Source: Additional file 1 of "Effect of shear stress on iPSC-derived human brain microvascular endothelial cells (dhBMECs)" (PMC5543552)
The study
The authors differentiate human induced pluripotent stem cells (BC1 line) into brain microvascular endothelial cells, grow them as confluent monolayers in a microfluidic channel coated with fibronectin and collagen IV, and compare monolayers kept static with monolayers under flow at 4 or 12 dyne cm⁻².

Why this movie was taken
It is the 4 dyne cm⁻² condition, a shear stress chosen to represent the venous system. Single panel, live phase contrast, 10× objective, no fluorescent marker. Images were taken every 20 min; the printed clock (hh:mm) runs from -06:00 to 41:20. Flow is raised stepwise over the first 6 h, and time zero is when maximum flow is reached; it is then held constant. The flow direction is not marked in the frames. Scale bar 200 µm. The file has 285 frames, about 143 distinct, so many are repeats.

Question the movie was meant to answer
How do the shape, orientation, movement, division and loss of cells in the monolayer behave over time under this shear stress?

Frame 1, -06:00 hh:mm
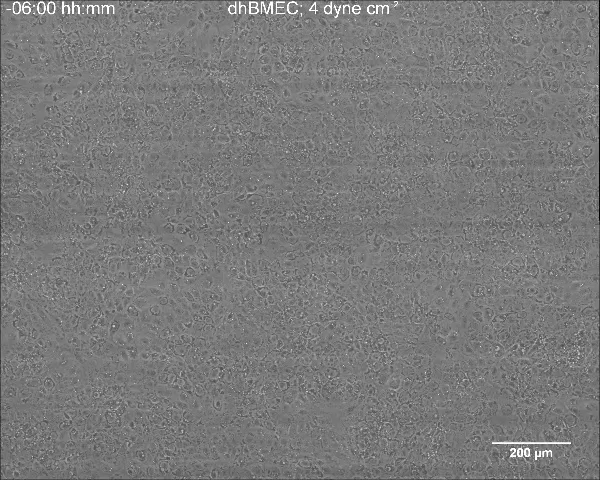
This is a model of the inner wall of a brain capillary or venule: stem-cell-derived endothelial cells joined in a single sheet, anchored by integrins to fibronectin and collagen IV. In brain endothelium, tight junctions (claudin-5, occludin, ZO-1) and VE-cadherin adherens junctions seal neighbours together, so the barrier depends on every cell keeping its contacts while cells move, divide or are lost. Flow drags on the apical surface, and work in other endothelia shows that the glycocalyx, ion channels such as Piezo1 and a junctional complex of PECAM-1, VE-cadherin and VEGFR2 sense that drag. Many of those endothelia respond by remodelling actin, elongating and aligning with flow. The experiment asks whether brain-type cells do the same at a venous-level stress, and how much they move and turn over.

At -06:00 the flow ramp is only beginning, so this is effectively the baseline. The sheet looks confluent, with closely packed, rounded to polygonal cells and no common long axis. Scattered phase-bright specks are probably granules, debris or dying cells; one still image cannot separate these or identify divisions. Smoother patches are probably thin, well-spread cells, because no clear bare edge surrounds them, but phase contrast at 10× cannot show whether the junctions are sealed.

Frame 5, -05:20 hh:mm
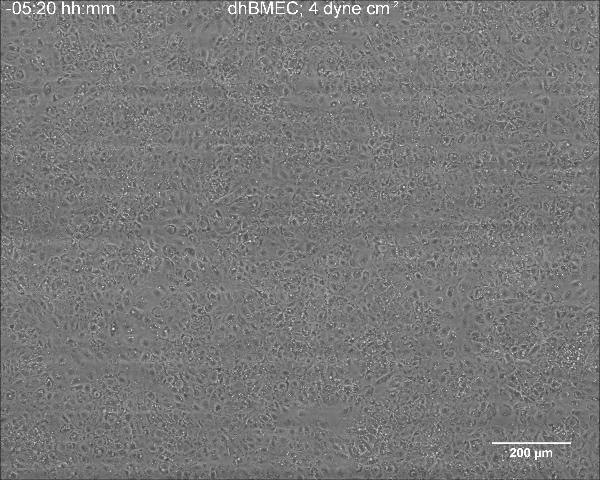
The monolayer holds together through the first 40 min of the flow ramp, with no visible reorganisation. Its cells remain closely packed and rounded to polygonal, with no shared axis. No bare area opens, and the smooth patches persist without gaining a retracting edge, which fits thin, spread cells better than a forming gap. Cell outlines and granules look crisper across the whole field at once, so this is more likely a change in focus than cells thickening or rounding up.

The lack of a shape change is expected this early. In other endothelia, calcium entry and kinase signalling begin within seconds to minutes of flow onset, whereas rebuilding stress fibres, adhesions and junctions into an aligned sheet takes many hours. Sensing may therefore already be under way here, but unlabelled phase contrast cannot show it. The cells' attachments evidently withstand the low starting stress, and I cannot identify a definite division or cell loss.

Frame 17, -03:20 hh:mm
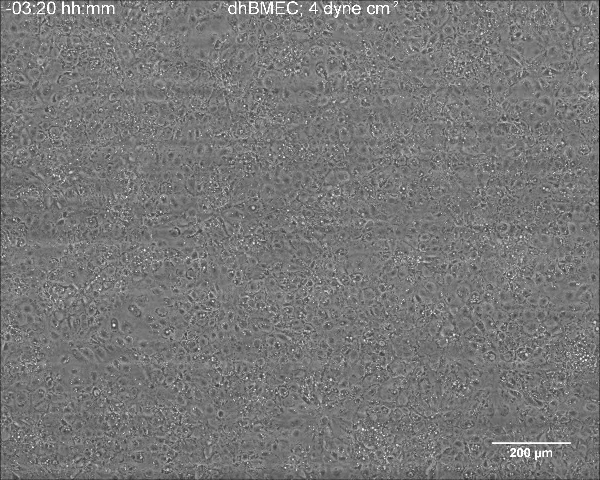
The cells are shifting against one another while the sheet stays closed, as expected of a living junctional monolayer. A dark, compact cell in one smooth patch barely moves over the two hours, but many cells elsewhere lose their earlier neighbour pattern, so the change is not simply a shift of the whole field. Outlines remain rounded to polygonal without a common axis, and no gap opens. Such local exchange probably needs junctions to be dismantled and rebuilt as actomyosin pulls on them.

Small bright clusters, some with streaks converging on them, form in places. One appears by about -04:20, persists for at least 40 min, and is now more granular. This could be neighbours drawing in around a contracting or dying cell, as during extrusion in other epithelia, or debris settled on a junction. I see no cell actually leave, so loss remains unproven, and without a static comparison none of this can be attributed to flow.

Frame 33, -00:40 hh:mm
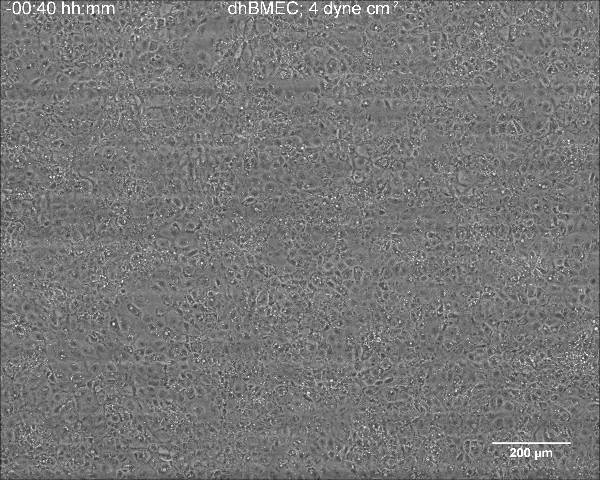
The monolayer nears full venous-level stress still closed and without a common axis, so the ramp has neither torn it nor aligned it. Cells remain mostly rounded to polygonal. The few elongated ones sit in small local groups pointing in different directions, which suggests they are being stretched by neighbours rather than steered by flow.

Those local pulls come and go. The streaks that converged on granular spots at -03:20, in the lower middle and the left of the sheet, are no longer distinct, while a new star-like cluster has formed on the right by -00:40. No hole remains where the earlier ones were. Neighbours probably contract toward a failing cell, reseal their junctions and relax, as in extrusion in other epithelia, but I cannot follow a cell out of the sheet. The granular cluster at the right margin persists throughout, so it fits adherent debris or a lingering dying cell better than a quick extrusion. The dark compact cell in the smooth patch still hardly moves, so motility varies between cells.

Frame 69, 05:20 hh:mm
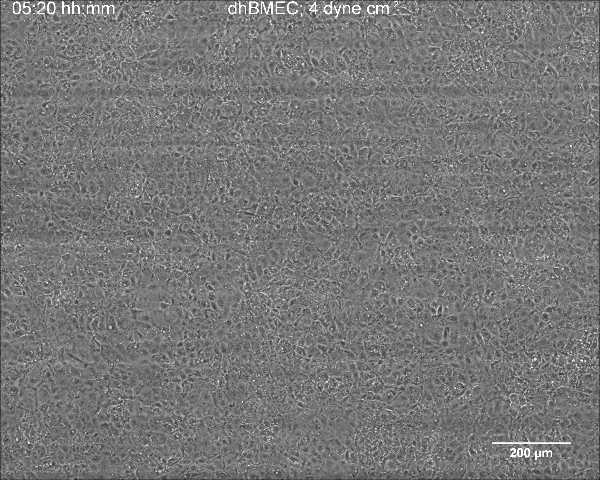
After more than five hours at full venous-level stress, the endothelial sheet is still closed and unaligned while its cells keep shifting, locally at about 4 µm/h. They remain mostly rounded to polygonal, and the few slender ones point in different directions, so flow has not imposed an axis. In many other endothelia, alignment takes many hours to a day or more and often higher stress, so this is too early to call these cells unresponsive.

Two local pulls can be followed. In the upper left of the sheet, a few parallel elongated cells at -00:40 drew into a radial rosette by 00:20, loosened by 01:20 and were indistinguishable by 02:20, leaving no hole. The star-like cluster on the right was sharpest at about 00:00 and had dispersed by 01:20. Actomyosin contraction around a failing cell, followed by junctional resealing, would fit this timing, but so would a transient knot of motile cells; no cell is seen leaving.

In the lower right, a large, smooth, spread cell with a dark, nucleus-like centre keeps its place, flanked by dark, slender neighbours that probably stand taller where they are squeezed beside it. The granular cluster at the right margin persists.

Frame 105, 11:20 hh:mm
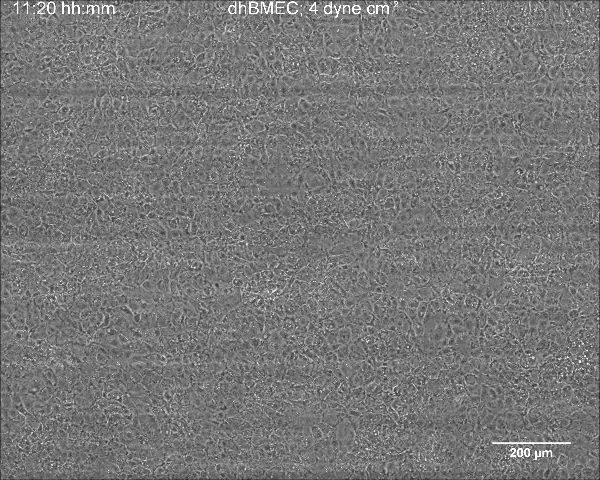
The endothelial sheet keeps shifting locally without opening or adopting a flow axis, now more than eleven hours into full venous-level stress. Most cells remain rounded to polygonal, so these cells have probably balanced movement with junction renewal. Local movement is slightly slower, about 3.5 µm/h, as would be expected if a confluent layer is beginning to settle. Absence of alignment is becoming more informative, but later hours and a static control are still needed.

Local disturbances differ in duration. Near the middle of the sheet, a bright granular knot is recognisable by 07:20 and still present at 11:20, outlasting the earlier rosette. Persistent contraction around a failing cell could explain it, as could crowding or accumulated debris, and no extrusion is visible. Beside the smooth, spread cell in the lower right, the dark, slender neighbours persist to about 08:40 and are gone by about 09:20. The spread cell stays closed and shows a pale oval outline, so the slender cells may have flattened, been covered by neighbours or been lost. Division cannot be identified.

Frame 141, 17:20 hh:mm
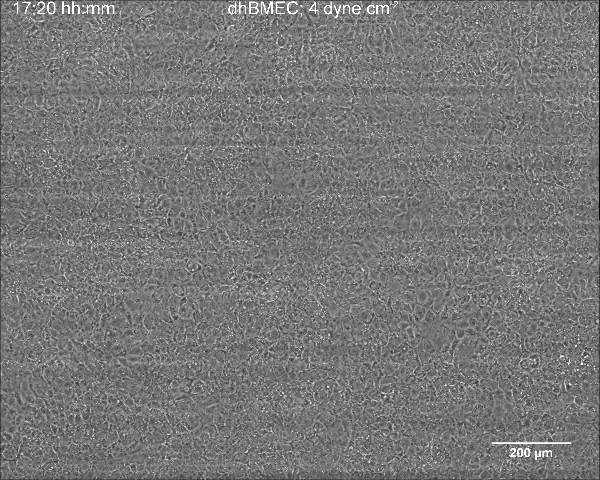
The endothelial sheet remains closed and its cells are slowing: local movement is now about 3 µm/h, against about 4 µm/h near the start of full flow. A confluent layer whose junctions and adhesions mature, or whose cells pack more closely, would settle in this way, so slowing need not be a response to shear. More than 17 hours at venous-level stress have still not given the sheet a common axis, and most cells stay rounded to polygonal. If these cells were building aligned stress fibres as many other endothelia do, some shared elongation might be emerging by now; its absence favours a weak shape response, though slower alignment remains possible.

The bright knot near the middle is still recognisable at 16:20 but looser and fainter by 17:20, without leaving a hole. Gradual release of tension or clearance of debris would fit better than a brief extrusion. In the upper right, short streaks converge in a new star-like arrangement by 17:20, so local pulling probably continues.

Dark cells with bright borders reappear beside the smooth, spread cell in the lower right around 12:20–13:20, so the earlier fading there need not mean cell loss. The right-margin granules persist but look sparser. No division or extrusion can be confirmed.

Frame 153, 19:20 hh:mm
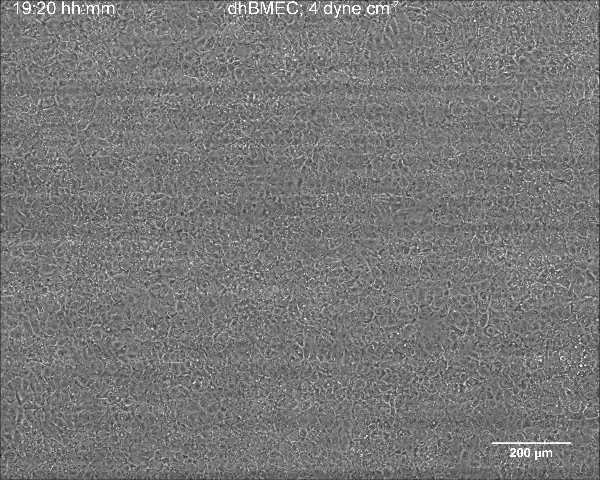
The endothelial sheet keeps remodelling locally without opening or aligning, now more than 19 hours into full venous-level stress. Most cells remain rounded to polygonal, and the short groups of slender cells near the upper edge and lower left margin do not spread into a shared orientation. Neighbour-generated tension therefore still seems a better explanation for their shape than flow steering.

The star-like pull in the upper right becomes less distinct. Just beside it, a compact dark cell or pair of cells with bright granules stands out around 18:20–18:40, then a narrow dark cell profile occupies the site by 19:00–19:20. A cell squeezed between moving neighbours, or one contracting as it fails, could produce this. Rounding for division is also possible, but I cannot resolve two daughters or a departing cell.

The central knot has faded further and cells still cover its site, supporting slow relaxation or debris clearance. The right-margin granules persist.

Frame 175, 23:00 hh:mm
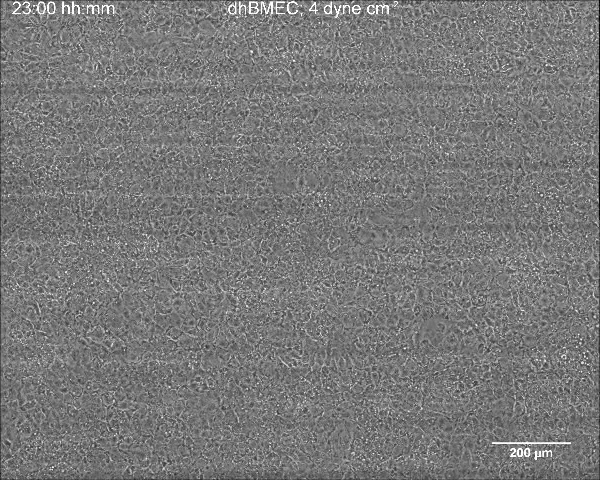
The endothelial sheet stays closed and unaligned 23 hours into full venous-level stress, and it continues to settle, with local movement now about 2.7 µm/h. Most cells are still rounded to polygonal. The slender cells near the upper edge and lower left margin lose their distinct grouping, while a short row of parallel cells stands out in the lower middle by 23:00. Such reversible elongation fits shifting neighbour tension better than progressive steering by flow. Nearly a day without a shared axis strengthens the case for a weak shape response at this stress, though a static control is needed to judge flow's effect on movement.

In the upper right, one cell is squeezed further before it is lost from view. Between flatter cells with round nuclei, a slender, bright-edged profile sharpens by 20:40, is narrowest and clearest at 21:40, thins to a line by 22:00–22:20 and is indistinct by 23:00, with no hole left. The cell may have been pinched out or covered as its neighbours met over it, or it may have respread; neither extrusion nor division can be confirmed.

The smooth patch in the lower right stays bordered by cells, consistent with thin, spread cytoplasm. The right-margin granules persist, so steady flow has not cleared them.

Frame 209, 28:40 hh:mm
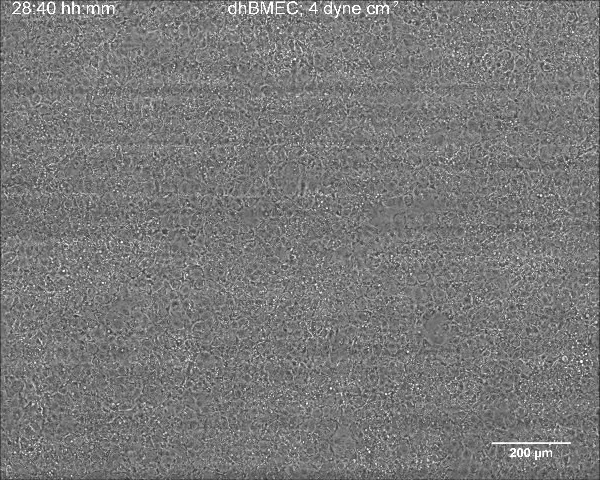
The endothelial sheet is quieter but still has no flow axis after more than 28 hours at full venous-level stress. Local movement has fallen to about 2.5 µm/h, well below the early rate, so its cells now shift mostly around their own positions. The parallel row in the lower middle disperses, and cells there are again mostly rounded to polygonal. A few slender cells lie side by side just above the centre, visible since about 25:40. Scattered elongation continues to favour local tension over flow steering, and it becomes harder to explain the lack of alignment as a mere delay.

In the right half of the sheet, a small granular cluster with short bright borders is distinct by 26:40, persists at 27:40 and is weaker by 28:40, with no hole left. Contraction around a failing cell or passing debris would fit; no extrusion or division can be confirmed.

The round smooth patch in the lower right, roughly 60–80 µm across, stays in place, its border now clearer where compact dark cells line it. It occupies the site where a spread cell with a nucleus-like centre was seen early on, so one very large, thin cell is the likeliest reading, and a bare gap is less likely. The right-margin granules persist.

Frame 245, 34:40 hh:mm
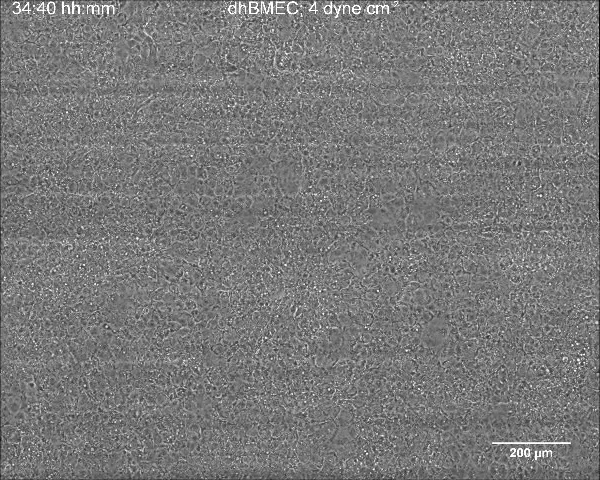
The endothelial sheet stays closed and without a shared axis after more than 34 hours at full venous-level stress, while brief local disturbances continue within a slowly moving layer. Near the right margin, above the persistent granules, a small dark profile seen from 28:40 becomes a compact granular cluster by 30:00–30:40, is weak by 31:40 and leaves no hole. A dying cell that blebs and is then shed or engulfed would fit this sequence better than most earlier spots, but passing debris remains possible and no departure is seen.

The slender cells just above the centre hold together to about 32:40, then lose their grouping, and smoother, probably spread cells lie there by 34:40. Meanwhile, near the upper edge, where the cells have long looked densely packed and granular, bright borders sharpen into a knot from about 31:00, and curved slender cells appear to its left by 34:40. These changing directions again favour neighbour tension over flow steering. The smooth patch in the lower right stays in place, though its dark border is less distinct. I cannot identify a division.

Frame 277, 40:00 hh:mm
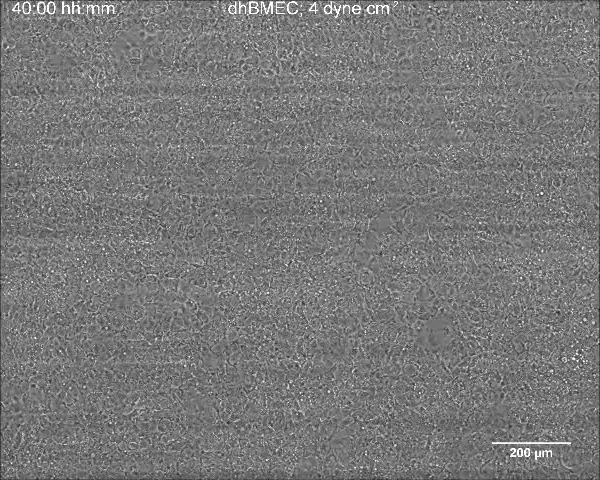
The endothelial sheet is still closed and without a shared axis after 40 hours at full venous-level stress, so delay alone is now an unlikely reason for the missing alignment. Other human brain endothelial models also fail to align under flow (PMC11853657). These cells probably keep their cortical actin and junctions rather than building flow-aligned stress fibres, though neither is visible here.

Local pulls continue to resolve. The bright-bordered knot near the upper edge stays distinct to about 38:00, then loosens by 39:00–40:00 without leaving a hole. The curved slender cells to its left give way to a smoother area, probably spread cells. In a smooth patch right of centre, a curved slender profile stands out around 37:20 but not afterward, fitting a cell passing through or briefly stretched.

The sheet as a whole now stays largely in place. Long-lived bright specks across it typically shift only about 10 µm in 12 hours, less than a cell's width, and the right-margin granules shift just as much. Those granules could therefore be carried by nearly stationary cells as easily as fixed to the channel, and their persistence does not tell debris from cell contents. The lower-right smooth patch also stays put. No division or extrusion can be confirmed.

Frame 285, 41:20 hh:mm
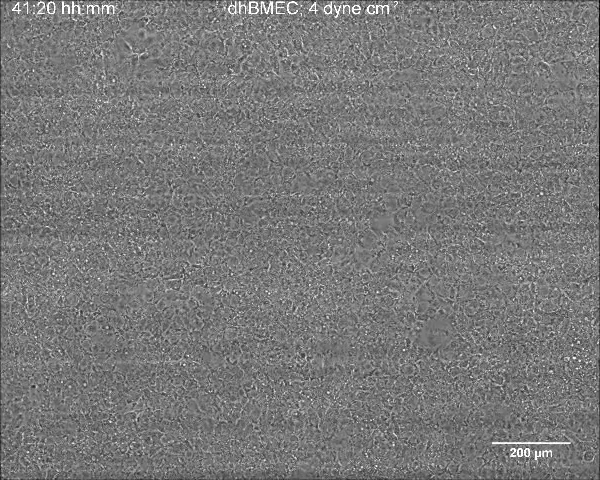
The endothelial sheet ends the recording closed and without a shared axis, after more than 41 hours at full venous-level stress, moving locally at only about 2.5 µm/h. Local pulling continues even so. In the smooth area at the upper left, where faint cell borders and round, nucleus-like centres mark thin, spread cells, a dark, star-shaped profile with bright borders becomes distinct by 41:00 and persists at 41:20. A thin cell may be contracting there while its junctions stay attached, leaving drawn-out arms, or a neighbour may be crawling in; its angular shape argues against mitotic rounding. In the upper right, a short bright-edged profile appears by 40:40 and is still present at 41:20, probably a stretched or squeezed cell.

The lower-right smooth patch still holds, and the right-margin granules remain.

Taken together, the movie supports a sheet that rearranges locally, settles with time and does not align with flow. Division and loss rates remain unresolved, and attributing any behaviour to shear requires comparison with the static monolayer.

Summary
Brain-type endothelial cells form a barrier by joining into one sheet, so each cell must keep its contacts while it moves, divides or is lost. At -06:00 the monolayer was already confluent, with rounded to polygonal cells and no common axis. It came through the flow ramp without visible tearing (-00:40) and held for more than 41 h at full venous-level stress. The clearest change with time is that the sheet settled: local movement fell from about 4 µm/h around the start of full flow to about 2.5 µm/h by 27 h and stayed there. Small groups still drew together and relaxed: a rosette in the upper left at about 00:20 was indistinct by 02:20, a granular knot near the middle lasted from about 07:20 to beyond 16:20, and a slender profile in the upper right sharpened at 20:40–21:40 and was gone by 23:00. None left a visible hole. Actomyosin contraction, with junctions dismantled and rebuilt, probably drives this, but neither is visible. Slender cells appeared in scattered groups and dispersed, which fits neighbour tension better than flow steering. The sheet ended unaligned and slow, with contraction or crawling still under way in the upper left at 41:20.

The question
The movie answers this partly. Shape and orientation: by eye the cells neither elongate together nor align, and the texture shows no growing axis, though that measure would only reveal elongation of roughly 1.4-fold or more. Movement: cells slow by about 40% and long-lived specks shift only about 10 µm in 12 h, with no shared drift resolved. The static and 12 dyne cm⁻² companion monolayers slow almost identically and also stay unaligned, so the slowing probably reflects a maturing or more crowded monolayer rather than shear; this is one field per condition. Division and loss are not answered: no mitosis or extrusion can be confirmed at 10× with 20 min intervals. The best candidate for loss is a dark profile near the right margin that became a granular cluster and faded (28:40–31:40), but debris is possible. Visible continuity suggests that any losses were repaired, but does not prove sealed junctions.

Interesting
1. The sheet slows alike with and without flow, while its texture becomes only slightly finer. Junction and adhesion maturation or crowding could each cause this; I am confident in the slowing and unsure of the cause. Nuclear counts with ZO-1 and F-actin reporters would separate them.

2. A round smooth patch in the lower right, about 60–80 µm across and much wider than nearby cells, can be followed from about the start of full flow to 41:20, and early on it has a nucleus-like centre. One very large, thin, perhaps polyploid cell seems likeliest, with moderate confidence; several thin cells are possible. Nuclear and ZO-1 staining plus local dextran leakage would decide.

3. No alignment appears in 41 h. Other human brain endothelial models also fail to align under flow (PMC11853657), yet stem-cell-derived brain-type cells on laminin-511 elongated, without aligning, under flow (PMC7488267). The fibronectin and collagen IV coating used here may therefore limit the response; repeating this movie on laminin would test that.

